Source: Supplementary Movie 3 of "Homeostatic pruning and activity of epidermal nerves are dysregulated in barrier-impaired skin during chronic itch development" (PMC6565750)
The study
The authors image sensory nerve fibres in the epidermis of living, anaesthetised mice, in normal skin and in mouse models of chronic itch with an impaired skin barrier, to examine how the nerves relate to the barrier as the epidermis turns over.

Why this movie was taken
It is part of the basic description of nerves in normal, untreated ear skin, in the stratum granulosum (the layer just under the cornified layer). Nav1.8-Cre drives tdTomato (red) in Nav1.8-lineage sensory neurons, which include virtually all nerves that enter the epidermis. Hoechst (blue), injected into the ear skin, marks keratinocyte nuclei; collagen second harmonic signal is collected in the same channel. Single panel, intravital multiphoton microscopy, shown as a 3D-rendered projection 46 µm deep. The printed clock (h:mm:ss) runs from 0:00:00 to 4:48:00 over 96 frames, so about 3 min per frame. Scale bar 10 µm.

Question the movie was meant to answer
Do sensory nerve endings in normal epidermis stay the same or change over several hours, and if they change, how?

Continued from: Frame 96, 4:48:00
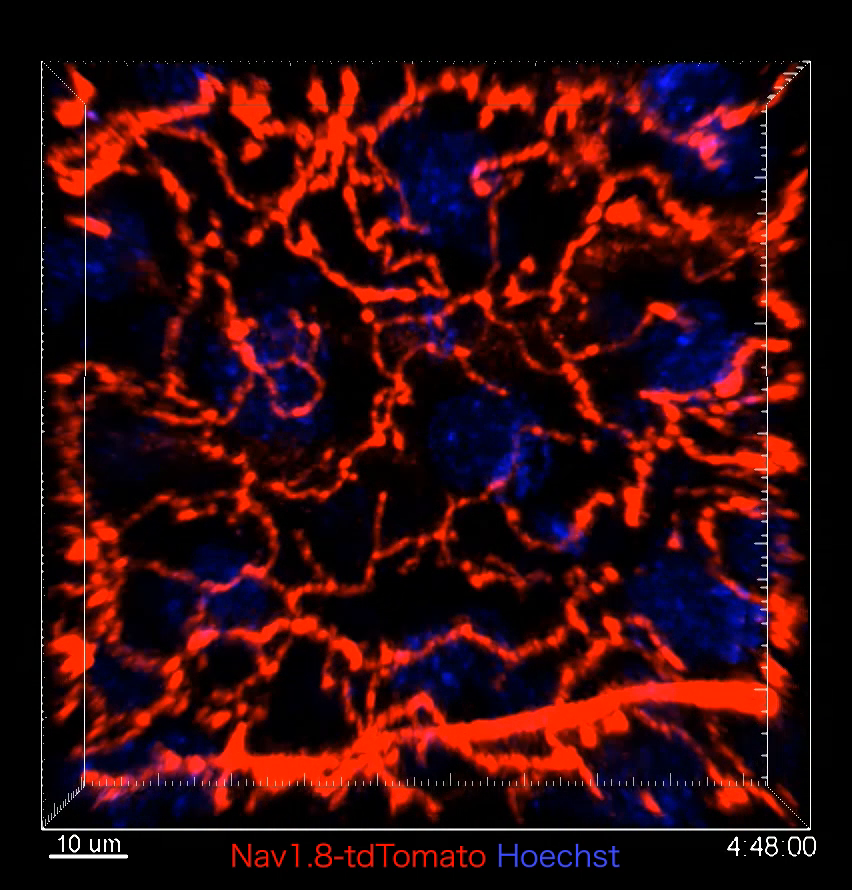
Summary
Nav1.8-lineage sensory axons end as free nerve endings among keratinocytes that are continually replaced, so each ending must keep or rebuild its place. Over 4:48, most main routes and most nuclei held their arrangement while local branches grew and withdrew. By 0:18 a hook on the left-hand nucleus had closed into a ring, and by 0:51 the strand linking that arbor to the central trunk had parted; it withdrew and did not rejoin. Between 0:39 and 0:51 a new process extended about 7 µm over the right-hand nucleus. Forks facing it lasted until about 1:33, then collapsed. The ring above the central junction opened to a swollen stump by 1:39 and regrew as a hook by 2:27. Along the right-hand nucleus, a thick link was lost by 0:57, rejoined around 2:09 and parted again by 2:21; one branch then shortened by 5–6 µm, leaving beads. A stouter fork there faded to a thin link by 3:39, then was bridged again from about 3:57. A new process crossed a lower-left nucleus by 4:48, while links at the central junction were lost. Extension at about 0.5–0.6 µm/min fits cytoskeleton-driven growth, although the cytoskeleton is unlabelled.

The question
The endings change. They extend, retract, fork and lose or regain links within minutes to tens of minutes, by local gain and loss rather than movement of the whole arbor, which drifts only about 4 µm as a unit. The movie answers clearly that they change, but only partly how. The best evidence is growth over the right-hand nucleus (0:39–0:51), the lasting loss of the left-hand link (from 0:51), the ring that opens and regrows as a hook (1:39–2:27), the branch lost just after 2:27, the upper-centre process (2:57–3:39) and the late process at lower left (4:27–4:48). Projected depth leaves true contact, severing and reconnection uncertain. One field cannot give the balance of gain and loss, and without a tight-junction label it cannot show whether the barrier guides remodelling; the authors' companion movies with ZO-1-Venus are aimed at that.

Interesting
First, stability differs between neighbouring branches. The hook on the left-hand nucleus closes by 0:18, and its ring persists to 4:48, although the branch beside it loses its link to the trunk, shortens, and a second process sprouts nearby. The ring may mark a stable keratinocyte border. I am confident of the persistence, not the cause; membrane and tight-junction labels would test it.

Second, a withdrawing branch left tdTomato-positive beads after 2:27 that were almost gone by about 3:15. In the authors' companion movie of pruning in normal skin, a branch likewise breaks into separate beads that fade over about 50 minutes, so fragmentation is a reasonable reading. Who clears them is not shown: in injured adult zebrafish epidermis Langerhans cells, not keratinocytes, engulf most axon debris (PMC10110399), but mouse skin may differ. My confidence is moderate for fragmentation and low for the clearing cell. Labelling both cell types and viewing single depth planes would show uptake.

Third, many fine branches look thinner and more beaded at 4:48 than at the start. The area of bright tdTomato falls by about a fifth, while the nuclear channel does not dim overall. Axonal stress from imaging or anaesthesia is possible, as are tdTomato bleaching and a change in depth; the largest bundle comes into view as one continuous cable during the first hour or so, which suggests the tissue settled in depth early on. I am fairly sure of the appearance, unsure of the cause. Less frequent imaging, a second stable axon label and next-day re-imaging would separate these.

